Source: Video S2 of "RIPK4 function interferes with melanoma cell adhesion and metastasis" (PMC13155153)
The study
The authors remove RIPK4 from human melanoma cell lines with CRISPR/Cas9 and test what this does to adhesion, cell shape, migration, invasion and lung colonisation in mice.

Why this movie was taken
It is part of the comparison of single-cell shape and movement in a soft 3D matrix. The cells are A375 melanoma cells, RIPK4-knockout clone #1; a separate movie (Video S1) shows the non-targeting control cells. Cells are spread through a bovine collagen I gel (1.5 mg/mL) with 10% serum; no inhibitor is mentioned for this movie. Imaging began about 1 h after seeding. There is one panel, in greyscale transmitted light (integrated modulation contrast, 20x objective), with no fluorescent marker. Z-stacks (8 µm steps) were taken every 5 min and maximum-projected for analysis; whether this movie shows a projection is not stated. The printed clock runs from 00:00:00 to 06:00:00 (h:min:s). A scale bar is drawn, but its length is not given in the available text.

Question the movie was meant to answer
What shapes and protrusions do RIPK4-knockout cells have in 3D collagen, do these change over 6 h, and how do the cells move?

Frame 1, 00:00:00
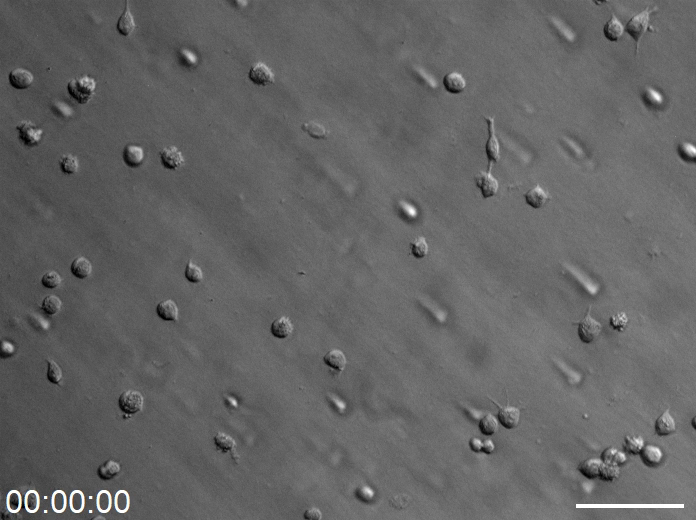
These are human A375 melanoma cells lacking RIPK4, suspended singly or in small groups in a soft collagen I gel whose fibres they can grip, pull on or squeeze between. In other work, melanoma cells in 3D collagen switch between two modes. In the elongated, mesenchymal mode, actin-driven protrusions and integrin adhesions pull on fibres. In the rounded, amoeboid mode, Rho/ROCK-driven cortical contraction raises internal pressure and pushes out blebs with little adhesion. The movie asks where cells without RIPK4 sit between these modes, and whether their shape and movement change over 6 h.

About an hour after seeding, most cells are still round, as expected for cells recently detached and only beginning to engage the matrix. They are already not uniform: some are smooth, while others have knobbly surfaces that suggest cortical blebbing, though stress or early death could look similar in a single frame. A minority have begun to polarise, drawing out a tapered tip or several thin spikes, and one spindle-shaped cell touches a rounded neighbour through a slender process. A small, smooth doublet may be a cell finishing division or simply two adjoining cells. Blurred cells lie at other depths, so their shapes cannot be judged. Migration cannot be read yet, and any RIPK4 effect needs the control movie.

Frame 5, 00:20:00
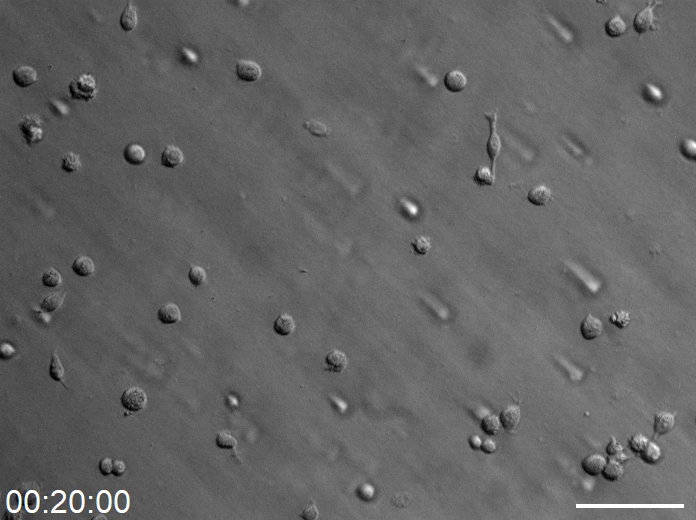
The knockout cells are remodelling their surfaces within minutes, but few are travelling. Rounded and protrusive states look interchangeable rather than fixed. One knobbly cell smooths into an oval between about 5 and 10 minutes and shifts roughly half a cell diameter, while another smooths more gradually in place. A small pointed cell instead becomes knobbly. This reversibility argues against early death in the cells that smooth, and fits cortical blebs or ruffles being pushed out and reabsorbed as actomyosin reseals the cortex. Several other cells stay knobbly throughout.

Protrusions are equally short-lived. Several cells withdraw long spikes or tips and round up, probably because their grip on collagen was weak or transient, while one round cell draws out fine spikes and tapers. The spindle cell keeps its shape as its process extends past its neighbour, which becomes more compact. At lower left, an overlapping pair resolves into two small round cells, possibly late division or simple separation.

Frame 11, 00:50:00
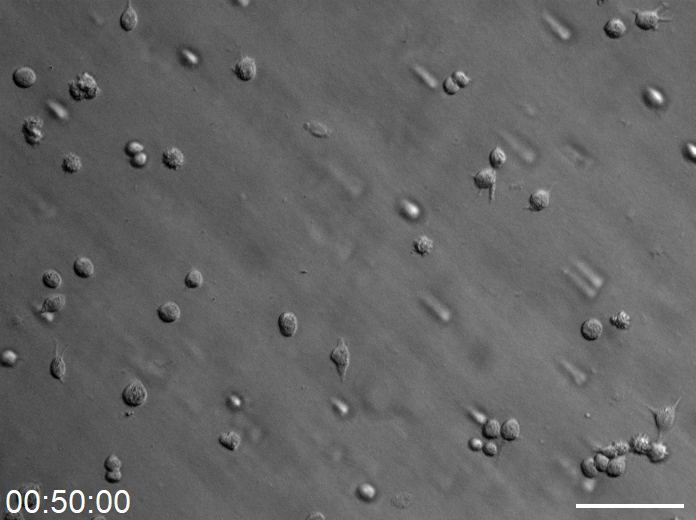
Some of the knockout cells are completing division, so a smooth sphere here is not always an unattached or amoeboid cell. One smooth round cell at upper left splits into two by 25 minutes, another at upper right splits between 30 and 35, and a large cell in the lower-right cluster probably divides around 45. Each pair appears within about one frame, as expected for contractile-ring cytokinesis, and the daughters stay side by side. This qualifies the first note: some of the initial smooth, round cells were probably already in mitosis.

Among the other cells, polarity keeps turning over. The spindle cell pulls in its long upper process after 30 minutes and shortens against its neighbour, while a thin process remains beyond that neighbour. Conversely, a knobbly central cell draws out into a two-tipped spindle, and a cell above the lower-right cluster lengthens its spikes, probably gripping collagen. Others lose their tips and round up. Net travel remains small.

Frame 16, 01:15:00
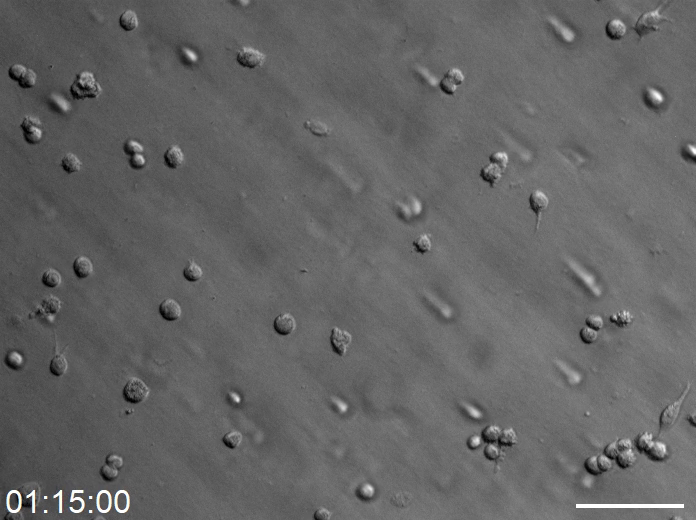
Among these knockout cells, polarisation is proving hard to sustain: some refine a main axis while others lose theirs within minutes. The multi-spiked cell above the lower-right cluster becomes a slender spindle between 65 and 70 minutes, keeping one long process pointing away from the cluster. This probably reflects a winning collagen adhesion while the competing protrusions are withdrawn. A cell right of centre similarly replaces several short spikes with a single thin process.

The opposite happens in the central two-tipped spindle, which pulls in both tips by 70 minutes and becomes compact and knobbly. The former spindle cell stays a compact, rounded body, while its neighbour turns knobbly at about 70 minutes and the long process beyond that neighbour is gone by 75. This fits traction giving way to cortical contractility, although blebs cannot be told from ruffles here.

Division continues: round cells split at right by 60 minutes, out of focus near the centre by 70, and at upper left by 75. The daughters stay adjacent. Most bodies barely travel, so reshaping still outpaces migration.

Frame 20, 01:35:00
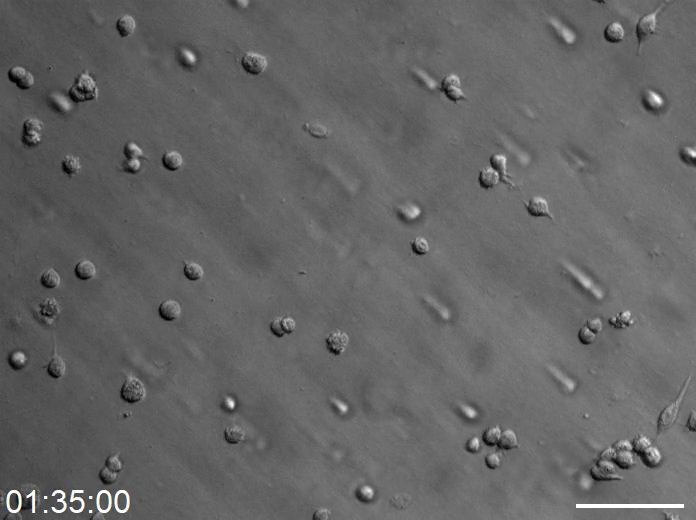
Some daughters of recent divisions now appear to be re-engaging the matrix, as animal cells usually do when mitotic rounding ends and integrin adhesions rebuild. In the left-hand pair that split by 25 minutes, fine processes appear by 01:30-01:35. One daughter of the upper-right division gains a pointed tip, and the two daughters at the left end of the lower-right cluster become a flatter, elongated mass by 01:30. The delay is roughly 45 to 65 minutes after cleavage. Renewed protrusion does not need a division, though: right of centre, the former spindle cell, which has not divided in the movie, sends a process past its neighbour by 01:35. Another smooth sphere, near the centre, divides by 01:25.

Elsewhere polarity remains unstable. The cell that had narrowed to one thin process grows a second tip by 01:25, loses the thin process by 01:30 and keeps short tips on a broader body, so that axis was not a lasting commitment. The spindle above the cluster does keep its axis, perhaps because its grip is firmer.

Cortical activity also switches: a small knobbly cell near the centre smooths by 01:30, as does one in the four-cell group while a beaded process beneath that group disappears. Bodies still barely travel.

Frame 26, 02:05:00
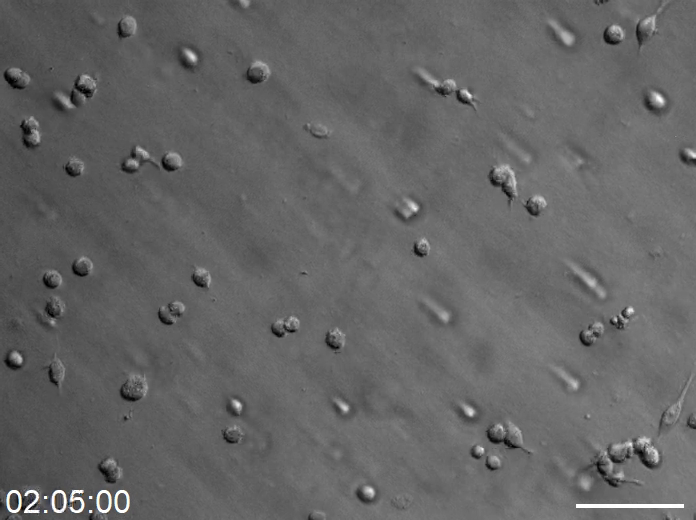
Several knockout cells in pairs now turn a protrusion into short-range movement. The upper cell of the pair right of centre stretches its process to the neighbouring cell by 01:45–01:50. Its body then shortens and slides past its partner toward that process, ending compact and knobbly by 02:00. This fits a front gripping collagen, or the neighbour itself, followed by contraction that pulls the body forward. It covers only about one cell diameter, and the reached cell rounds up.

In the upper-right pair, the pointed cell moves off its partner tip-first, leaving a gap by 02:05. Cells in a left-hand pair, the four-cell group and the lower-right cluster also extend processes, strengthening the case for matrix re-engagement.

A smooth sphere left of centre divides by 02:00, while a large knobbly cell nearer the top smooths into a sphere and shifts about half a diameter. One far-right cell resolves into several small round lobes, possibly large blebs or dying-cell fragments. Most other cells stay put.

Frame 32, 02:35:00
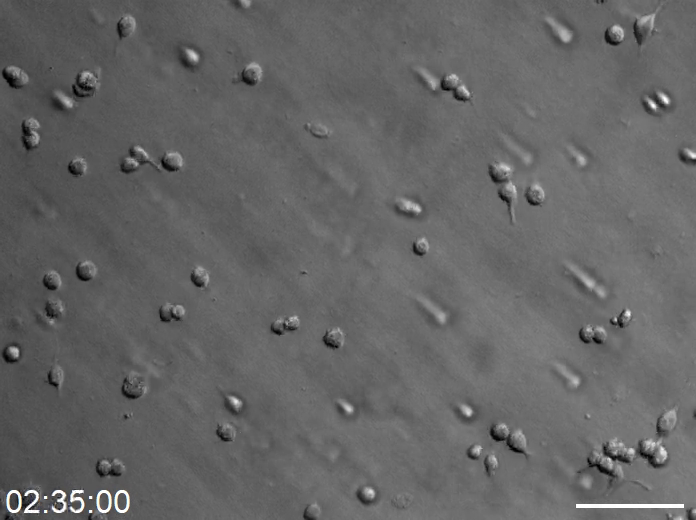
The knockout cells still gain and lose polarity without turning it into sustained travel. The spindle above the lower-right cluster pulls in its long process, mostly between 02:15 and 02:20, and becomes a short pointed oval. Its body shifts slightly toward the cluster, away from the process, so this looks like failed front adhesion followed by contraction; the firmer grip I suggested earlier did not last.

Conversely, in the pair right of centre, the lower cell lengthens a thin process away from its partner while its body rounds and separates, probably as the tip pulls on collagen. A small round cell left of the cluster also becomes tapered. In the upper-right pair, the pointed cell and its partner become compact and touch again by 02:30, undoing their separation.

The far-right lobes largely gather into one smooth, bright body, with a small lobe left beside it. That cell has been smaller than its neighbours and heavily knobbly from the start, so clumping of a dying cell's fragments is at least as likely as blebs being reabsorbed. One out-of-focus sphere at upper right divides by 02:15.

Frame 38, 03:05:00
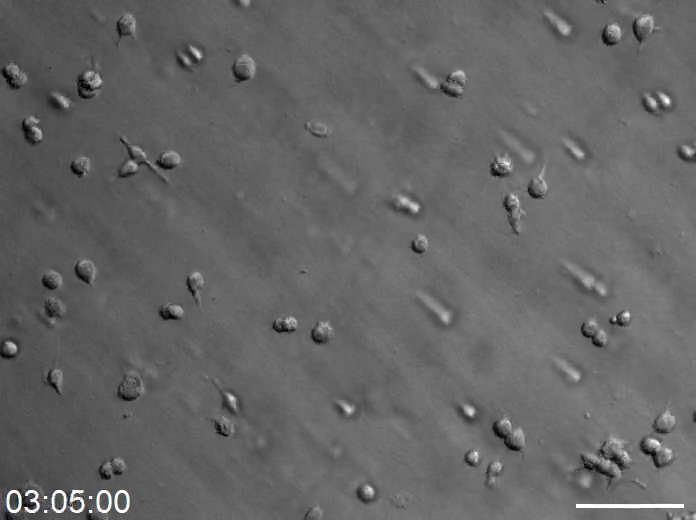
More knockout cells are now polarising, including some that had been round, but this still yields shape change more than travel. In the left-hand group, the upper cell lengthens into a bipolar spindle, its opposed processes clear from about 02:45, one passing its right-hand neighbour by 02:55-03:05. This suggests two competing collagen grips, which would stretch the cell rather than carry it forward. A cell at left tapers by 02:50-02:55, another left of centre grows a tail-like process by 03:05, and an out-of-focus one at lower left lengthens a thin process through the interval.

Right of centre, the reached cell that had rounded up re-polarises by 02:50, away from the group. The lower cell's thin process thickens and becomes knobbly as its body shifts slightly toward it, perhaps as contraction drives cytoplasm into it.

Elsewhere, the former spindle above the cluster rounds further and an upper-right cell loses its long spike. A sphere at upper left divides by 02:50. The far-right cell is now a smooth bright sphere. Its small lobe has been recognisable on the same side since about 00:20, far longer than a typical bleb lasts, so a fragment seems more plausible.

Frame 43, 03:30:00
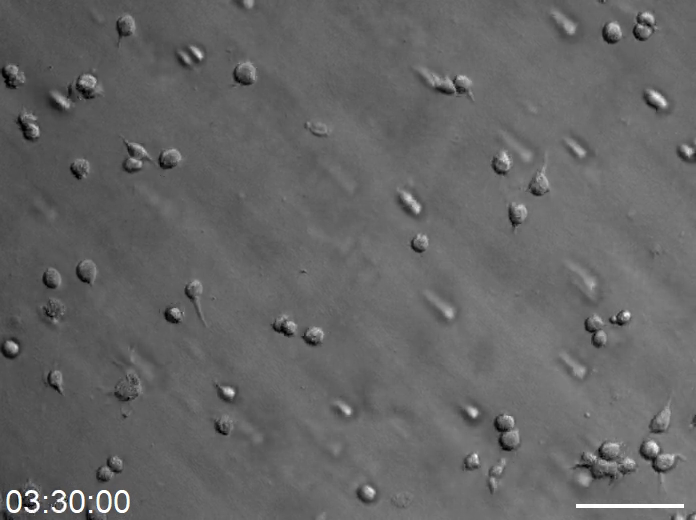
The knockout cells are resolving competing grips by letting some go, and again gain little ground. The left-hand spindle pulls in most of its long process beside its right-hand neighbour from about 03:15, keeping its opposite tip and a thicker body; losing one of two opposed collagen adhesions would explain this. Right of centre, the lower cell's body moves into its knobbly process as that process shortens, ending as a short-tipped oval. This supports contraction carrying the body forward, but over less than one diameter.

Other axes strengthen: the cell left of centre draws its tail into a long, thin process behind a rounded body, and the former spindle above the cluster re-polarises by 03:25. Beside it, the lower cell of the pair sends out two processes, while the cluster loses its long projection.

At upper right, the cell that had lost its long spike drops its remaining tip, is round at 03:10-03:15, and is two small bodies by 03:20, probably by division. This suggests retraction there was mitotic rounding rather than a migratory switch. The far-right cell's small lobe still persists, further weakening the bleb interpretation.

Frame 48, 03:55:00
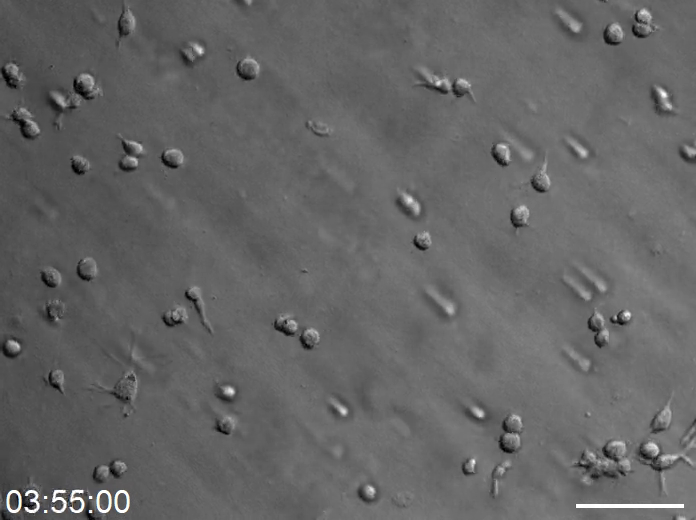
The knockout cells now divide more clearly into those building adhesive protrusions and those that stay round. Left of centre, the cell with a long tail begins moving into it: the process thickens from about 03:45 while the rounded body narrows, leaving a club-shaped cell by 03:55. I described that process as trailing behind the body, but it now looks like the leading side, with contraction probably driving cytoplasm toward a collagen grip. Actual displacement is still small.

The large knobbly cell at lower left becomes angular, with long, thin, branching processes in several directions, suggesting spread collagen traction without one winning axis. At top left a single-tipped cell stretches into a bipolar spindle, and the lower cell beside the cluster lengthens its processes, one reaching an elongated cell at the field edge. In the upper-central pair, daughters of the upper-right division at 00:35, the left cell sends out a thin process away from its partner by 03:45.

Elsewhere the left-hand spindle shortens further, and the tapered cell at left loses its tip. Two out-of-focus bodies at right lie side by side again from 03:35; they already did so between 00:25 and 01:00, so the pair is shifting position rather than dividing anew. The tailed cell's neighbour looks two-lobed because the daughters of the 02:00 division overlap there.

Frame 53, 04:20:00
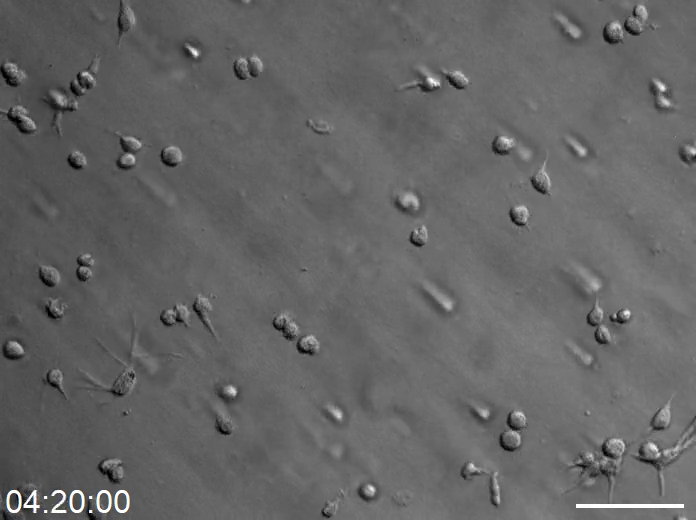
The tailed knockout cell left of centre now carries its body into its process, which confirms that the process was leading. By 04:00 the club becomes a spindle, and by 04:20 the body sits about half a diameter or more further along, with the thin tip still ahead. This fits collagen traction followed by contraction, and it keeps its axis longer than many earlier cells.

The branching cell at lower left pulls in its lower processes and lengthens the others, leaving a one-sided fan from a smoother oval body. Adhesions are probably becoming asymmetric, but its body hardly travels. At upper left, a cell that had lain beneath a large sphere has slid out and is branching. Near the cluster, a small round cell extends a process toward a rod-shaped neighbour by 04:10, while the cluster itself grows a long downward process by 04:20. In the upper-central pair, the left cell's process keeps lengthening.

Division continues among the rounded cells: one at left splits by 04:00, and two large spheres at upper left by 04:10 and 04:15. The one at left had been tapered and lost its tip before rounding, again consistent with retraction for mitosis. The tailed cell's two overlapping neighbours draw apart, one with a short process, about two hours after their division.

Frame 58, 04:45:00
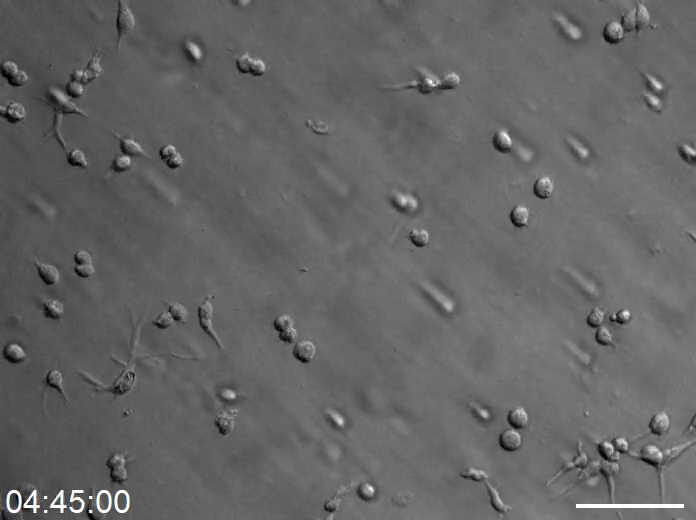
The knockout cells are splitting further between division-linked rounding and adhesive spreading. Two smooth spheres divide, one in the lower-right cluster by 04:25 and one at upper left by 04:35. A long-tipped cell right of centre pulls in its tip and rounds by 04:30, with a still uneven surface. This may be mitotic rounding, but it has not split, so simple loss of grip is equally possible. The cell above the cluster and the upper daughter of the right-hand pair that divided at 01:00 also lose their long tips.

Elsewhere, adhesion builds. In the top-right group, the two daughters of the 03:20 division become taller, pointed cells by about 04:30-04:40, consistent with re-spreading roughly an hour after mitosis. Beside the cluster's new daughters, another cell becomes angular with long processes. A branched cell at upper left extends a process to a small round neighbour.

The lower-left fan cell strengthens a long sideways process while its body stays put, probably because its pulls are balanced. The tailed cell remains a spindle and advances only slightly, so its axis endures but travel is slow.

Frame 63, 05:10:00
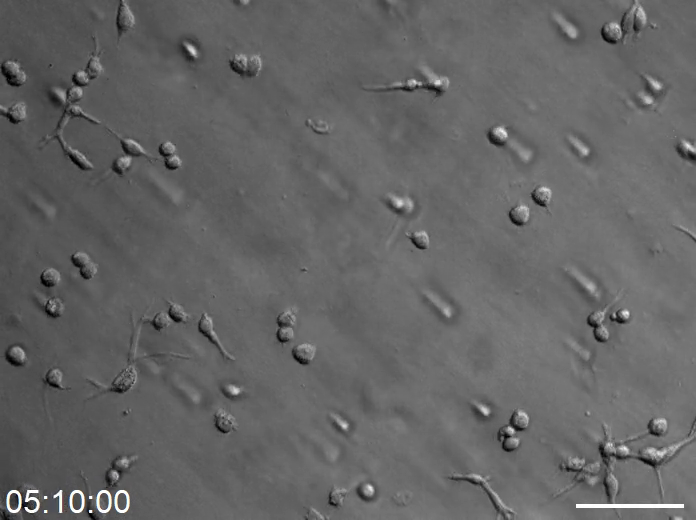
Several knockout cells are now stretching along lines that join them to neighbours, consistent with traction on shared collagen fibres or direct cell contact; unlabelled images cannot separate these. At upper left, the branched cell becomes thinner and links two cells through slender processes. The small round neighbour draws out into a spindle along one of them by about 05:00.

The tailed cell makes a clearer step: its rear spikes disappear, its rear end rounds, and body and tip both advance, the body by more than half a diameter. This fits release of rear adhesions, which probably limited its earlier progress. In the upper-central pair, the process lengthens and a bulge of cell body moves into it.

Elsewhere, polarity turns over. Beside the cluster's daughters, the angular cell loses its long processes and becomes knobbly, while a cell below them lengthens into a spindle. A tapered cell at left rounds by 05:00, but the upper daughter of the right-hand pair born at 01:00 regrows a long process. A smooth sphere left of the cluster furrows at 04:50 and is two cells by 04:55.

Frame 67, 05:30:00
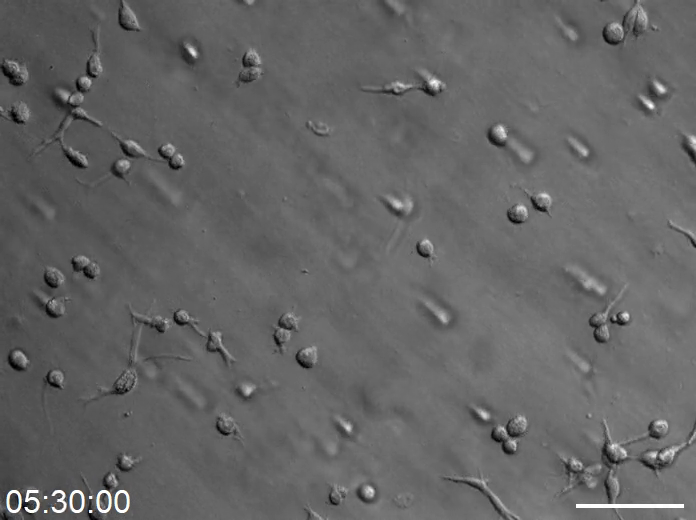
Several knockout cells now complete short steps by moving their bodies into a process that already holds the matrix. The tailed cell's body advances nearly one diameter toward a tip that hardly moves, shortening and broadening as it goes, which fits a firm front adhesion and contraction behind it. In the upper-central pair, the bulge becomes a body sitting along the process, separated from its partner, so the earlier bulging was the start of translocation.

Recently divided cells also re-engage the matrix. The tailed cell's two neighbours separate by sending processes in opposite directions, one toward the tailed cell and the other toward the fan cell's long process; shared fibres or contact could guide them. Another pair, near the top left of centre, pivots about a quarter turn by 05:20 and grows spikes, so joined cells can rearrange without net travel.

In the group left of the lower-right cluster, one new daughter smooths by 05:15 while the larger cell beside it turns knobbly by 05:20, again showing that cortical activity switches within minutes. No new division is clear.

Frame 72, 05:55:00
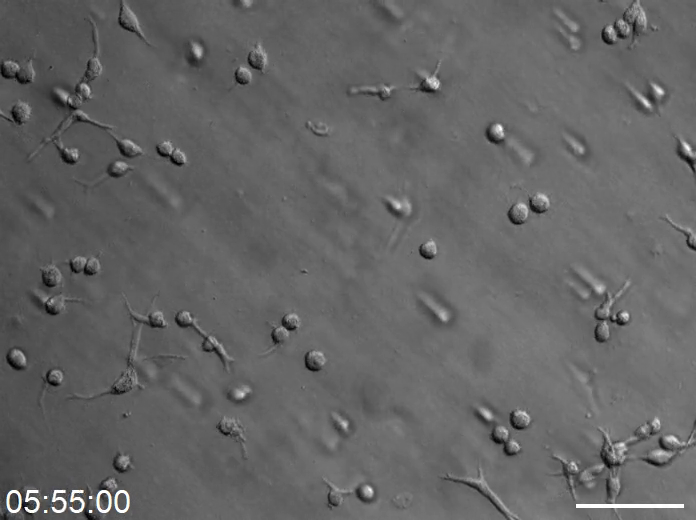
The knockout cells are still running division and adhesive remodelling side by side, so neither rounded nor elongated shape has taken over. Smooth round cells keep dividing: the sphere beside the tall pointed cells at top right splits by 05:55, and an out-of-focus cell at upper right resolves into parallel bodies by about 05:45-05:50, probably another division. The out-of-focus pair at right also lies side by side again, but it has been double since early in the movie. The cell above the lower-right cluster, round on its connecting process, becomes two-lobed by 05:50; because the new lobe lies along that process, the body may be spreading into it, although division is not excluded.

In the upper-central pair, the leading cell moves on by roughly its own body width as its tip also advances. A thin strand still joins it to its partner, which grows a new spike, fitting front traction with incomplete rear release.

The tailed cell, by contrast, stops advancing and lengthens again, so its step did not become continuous migration. The fan cell spreads at its base and extends its lower process, again without travel. Right of centre, one of two round neighbours drops its lower spike but keeps another, and a spindle at upper left rounds up; lost grip or mitotic entry could explain such retraction.

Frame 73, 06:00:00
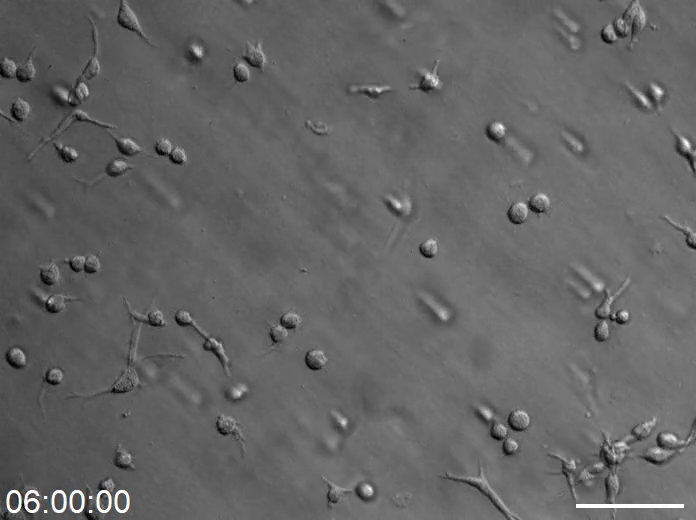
In the final five minutes, the knockout cells again release and rebuild contacts. In the upper-central pair, the strand joining the leading cell to its partner disappears, leaving a gap and a slender, separate spindle whose body moves ahead by roughly a third to half of a round cell's diameter. This completes the rear release that lagged at 05:55, probably as adhesion or tension along the strand gave way. The partner keeps its spikes.

The cell above the lower-right cluster is now one elongated, pointed body lying along its connecting process. It was therefore probably a single cell spreading into that process, by transient constriction, rather than two daughters. The upper cell of the pair near the top left of centre grows more spikes, while a cell below the upper-left branched cell loses most of its linking process.

The tailed cell shifts only slightly, and the fan cell stays anchored. At six hours, round, knobbly, spindle and branched cells still coexist: the movie shows plastic shape with short, intermittent steps. Whether RIPK4 loss causes this needs the control movie.

